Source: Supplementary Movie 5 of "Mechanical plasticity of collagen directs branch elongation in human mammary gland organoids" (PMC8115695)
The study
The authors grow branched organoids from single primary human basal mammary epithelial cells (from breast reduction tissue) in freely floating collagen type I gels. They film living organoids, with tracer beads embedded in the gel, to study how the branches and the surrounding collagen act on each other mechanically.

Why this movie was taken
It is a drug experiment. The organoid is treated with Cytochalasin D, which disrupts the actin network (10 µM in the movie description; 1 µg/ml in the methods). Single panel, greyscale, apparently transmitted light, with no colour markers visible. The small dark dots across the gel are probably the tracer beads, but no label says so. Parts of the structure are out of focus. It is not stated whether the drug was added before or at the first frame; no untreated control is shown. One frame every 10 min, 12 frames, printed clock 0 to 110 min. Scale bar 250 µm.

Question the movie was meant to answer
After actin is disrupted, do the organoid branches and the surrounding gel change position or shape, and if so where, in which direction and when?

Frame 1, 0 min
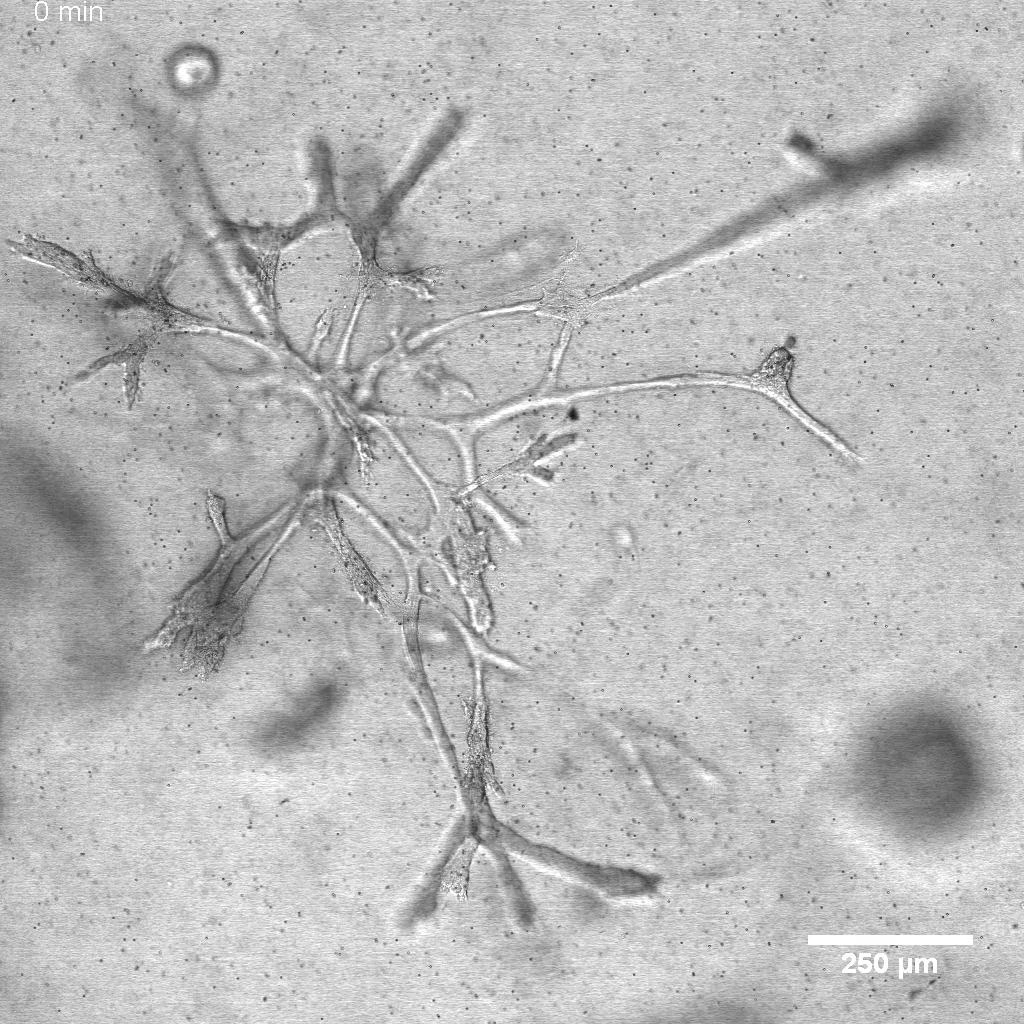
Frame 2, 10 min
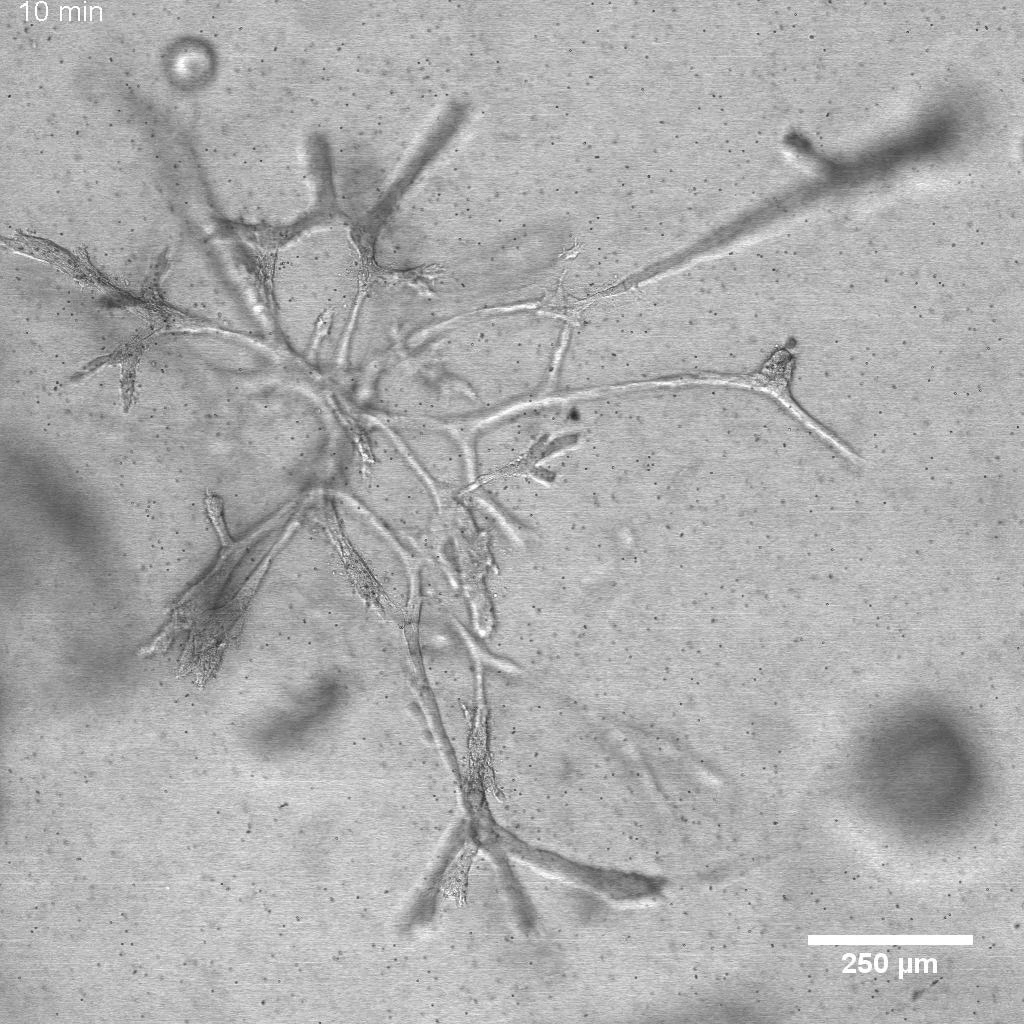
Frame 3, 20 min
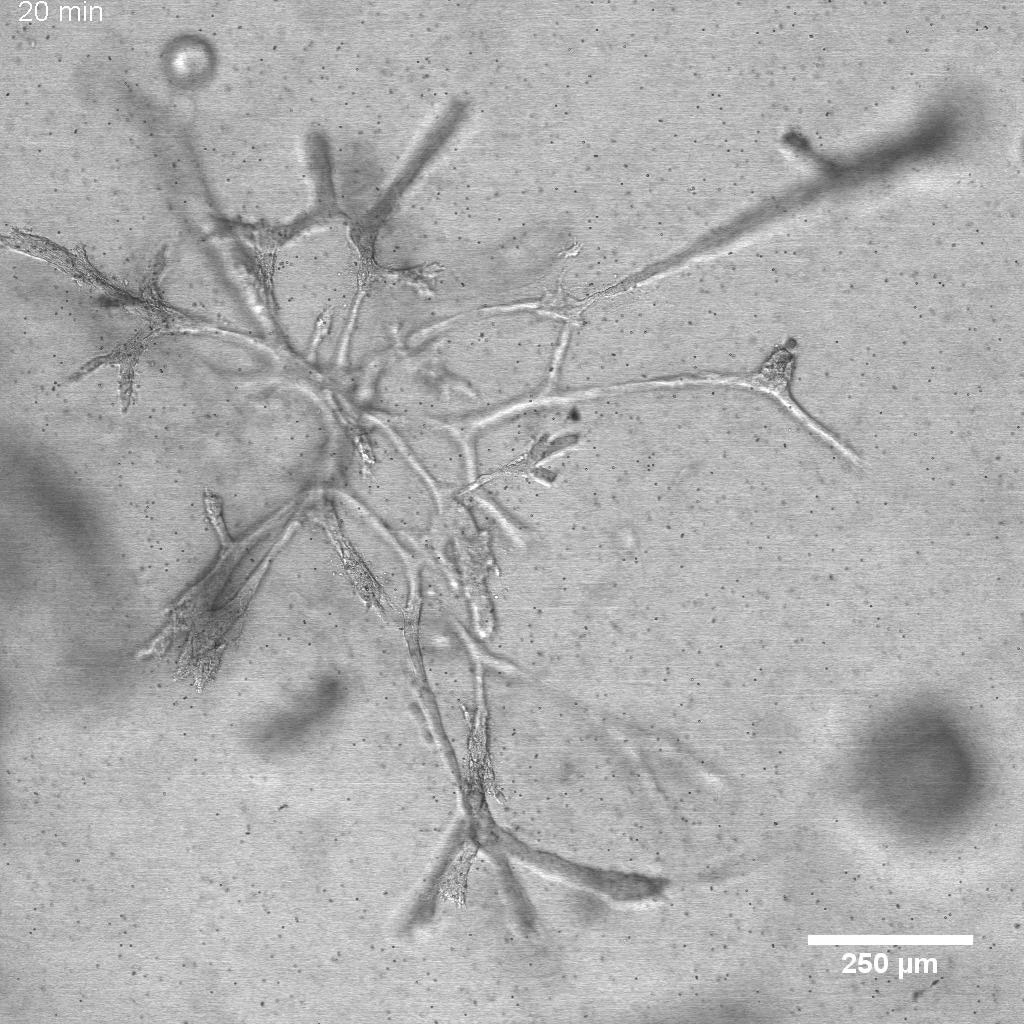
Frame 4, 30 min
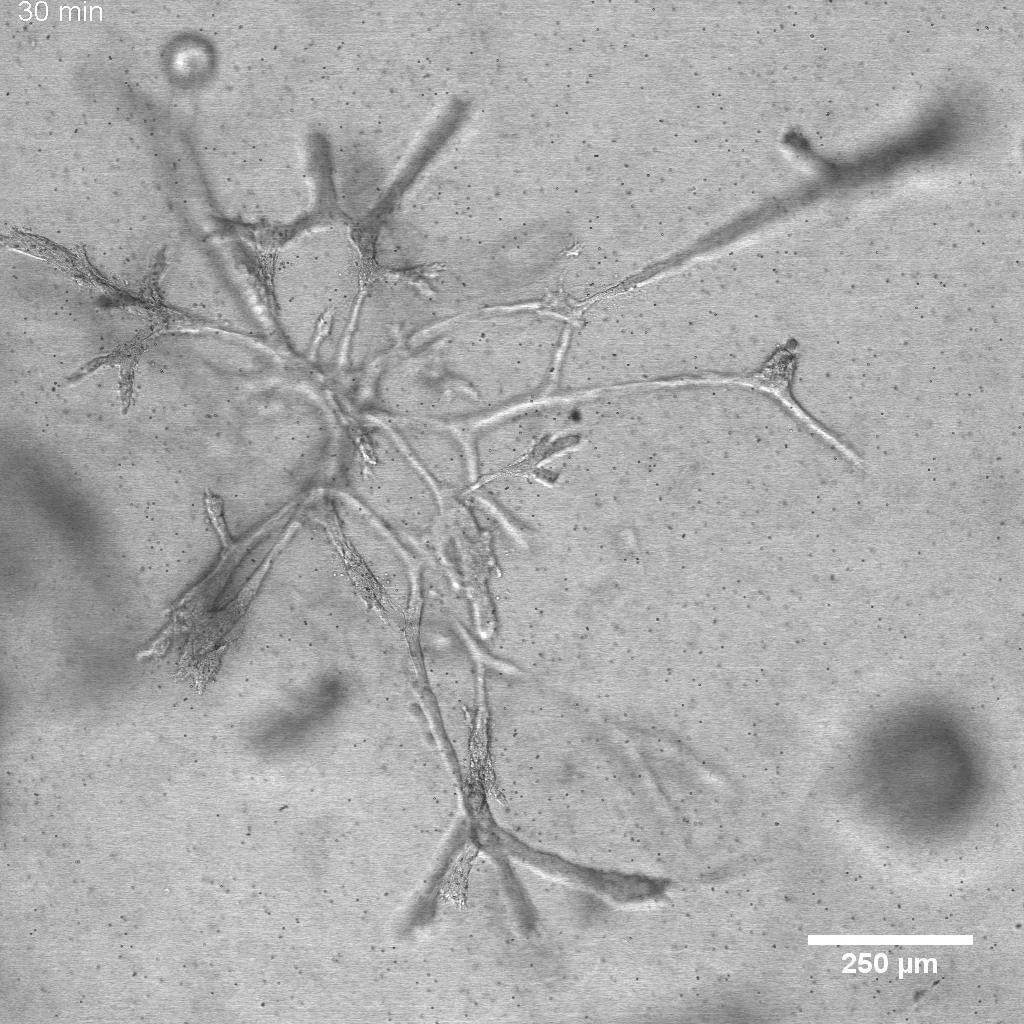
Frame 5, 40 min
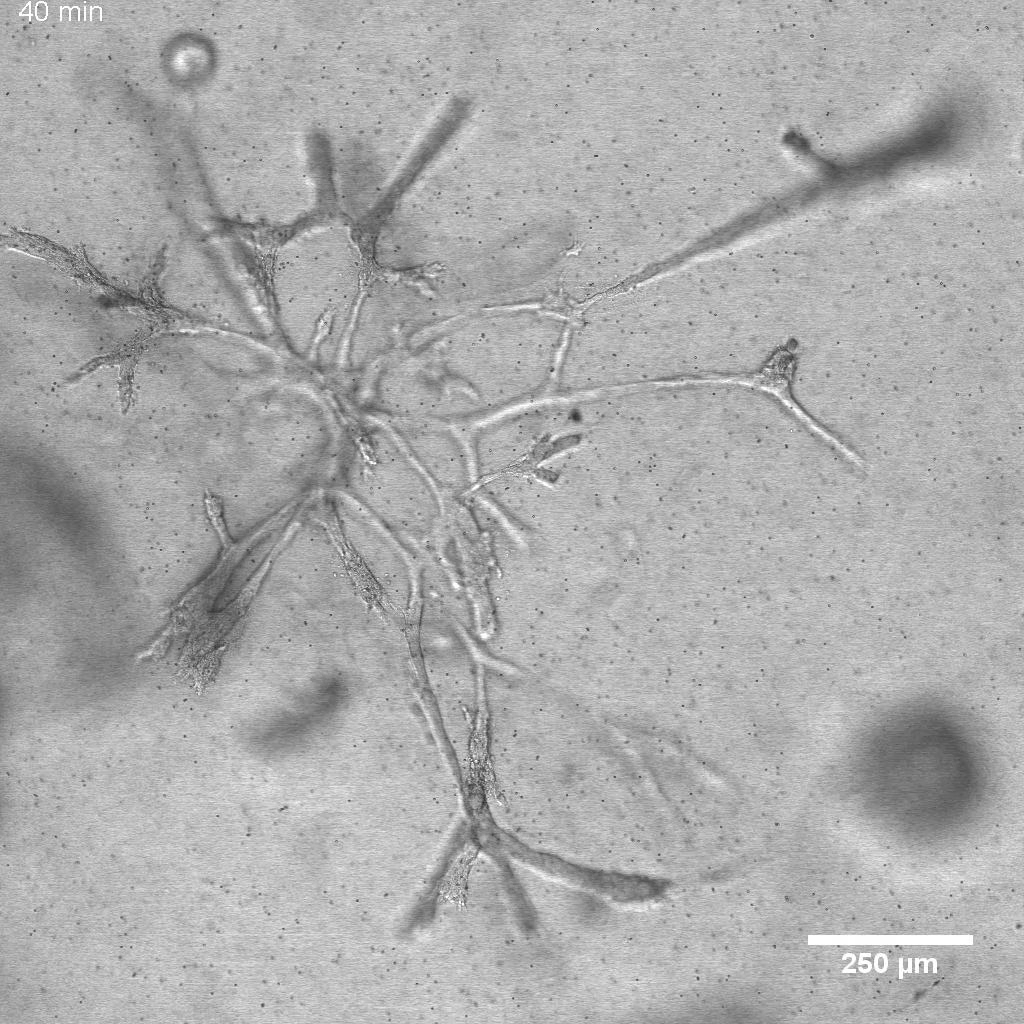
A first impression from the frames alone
Branches and gel expand outward together, about half of it within the first ten minutes, while the tree keeps its form. Frames: by the measurements in the notes, branch ends and nearby dots (probably tracer beads) move outward together. The gel area grows by about 1.5%, 0.5% and 0.24% in the first three intervals, out of about 2.7% in all. Fine points and branch continuity persist. Established: actomyosin pull strains collagen, and Cytochalasin D disrupts the actin that carries it. Inference: a small stored elastic strain recoils when active pull is lost, while most of the extended form is already set in cells and matrix. Swelling of the floating gel after handling is the main alternative.

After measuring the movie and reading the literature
Cutting actin lets the stretched gel spring back
When a drug takes apart the actin in a branched human breast organoid, the branches and the collagen near them spread outward by a few percent, half of it within ten minutes, which the paper already reports and plots as release of the organoid's own pull.

No control for this drug could be run: the movie has no frames before addition, no vehicle and no cell-free gel, and there is no second Cytochalasin D movie. What follows is one organoid.

In it, branches and nearby collagen move outward, as the first reader said. Average area grows in 11 of 11 intervals, by 1.47% in the first ten minutes, then 0.48%, 0.25% and ever less, 2.87% in all, half by the second frame. The method reads an imposed 0.05% dilation correctly and zero on a noise copy.

The expansion is not uniform. Using every measured site, the median gain is 3.9% on the organoid, 2.1% at 40-80 pixels and 0.06% beyond 120 pixels. General swelling or a change of magnification would stretch all sites alike. Frame 1 is sharper and brighter, so slight refocusing is possible, but the later strain maps correlate with the first at 0.86 and 0.67. Swelling confined to the dense collagen near branches remains possible.

An idea in my first draft failed. I had read the recoil as sitting at branch ends; across 11 ends and 8 inner sites there is no significant difference (p = 0.22), and two inner sites gain 5.6 and 6.4%. One of ten hub-to-tip distances shortened slightly.

The comparison movies fit, with limits. Untreated gel contracts on average, but expands in 46 of 135 intervals; its largest expansion is 0.39%, about a quarter of the first interval here. Under Y-27632 the gel expands in 10 of the first 11 intervals, about 2.1%, then contracts again; single intervals hardly exceed the untreated range. When gel is cut ahead of a tip, the tip goes back towards the body. The best reading is that branches pull, collagen pulls back, and loss of pull lets collagen carry the ends out. Cause, and the elastic against plastic split, are not tested by this movie.

The source paper says all this. Its text describes immediate relaxation with branch expansion, citing this video, and mainly plastic retained deformation. Figure 3a shows outward beads in 31 organoids, 3b a trace through drug addition, 3c kept alignment and 3f lengthening; Figure 1 shows spontaneous relaxations fading with distance; Figure 4e a collagen cage left without cells; Figure S1k beads under Y-27632. Partial release of collagen strain by cytochalasin D was known for cancer cell pairs (PMC5635002). Only a strain map of one movie is added, and it is expected. The finding is real, soundly read, and already in the paper.

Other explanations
(1) Uniform swelling of the floating gel: predicts equal area gain everywhere; beyond 120 px the median is 0.06% against 3.9% on the organoid. As main cause about 2%; the first interval alone has 0.25% in the far bin, so a small uniform part is not excluded. Swelling limited to the dense collagen near branches is not excluded by this map; about 2%. (2) Magnification, focus or drift: frame 1 is brighter and sharper (186 against 173; 0.071 against 0.061), so slight refocus is possible, but later maps correlate 0.86 and 0.67 with the first. About 1%. (3) Spontaneous relaxation, as untreated gels show: real (46 of 135 intervals) but far smaller, at most 0.39%. About 1%. (4) Expansion already running before the drug: not excluded by this movie; Fig. 3b speaks against it. About 1%.

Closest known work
PMC8115695 (source; opened): same experiment, direction, kinetics and conclusion; lacks only a whole-field area strain map. PMC5635002 (opened): Cytochalasin D partly relaxes collagen bundles between breast cancer cell pairs and leaves residual strain; different cells and read-out. PMC7192581 (opened): single-cell contractility from deformation released 30 min after cytochalasin D; not branched organoids. PMC4582177 (opened): same organoid assay, basal cells shrink whole gels; no acute recoil in passages read. PMC3316584, PMC6414652 (abstracts only). Left as new: only the measured fall of area strain from 3.9% to about 0 with distance in this one movie, which Fig. 1g and 3a lead one to expect.

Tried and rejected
Rejected after test: 'concentrated at branch ends, stalks unchanged' (p = 0.22; hub 3.6%, left stalk 5.6%, upper lower-stalk 6.4%; right-hand upper end only 1.0%). The first check used hand-picked sites. Path lengths: 2 of 3 stalks about -0.1% but the left stalk +2.6%; terminal paths +3.4 to +12.4%; tracking closure errors up to 3 px, and the 12% disagrees with hub-to-tip distances, so not used. Narrowed: 'untreated gel contracts in every interval' was true of 11 intervals only; over 135, 46 expand. Y-27632 map keeps 232 of 1271 patches, so its spatial pattern is not used. Crude scale bar check misfired at frame 1 and strain direction ahead of tips rests on 14-18 patches; neither used.

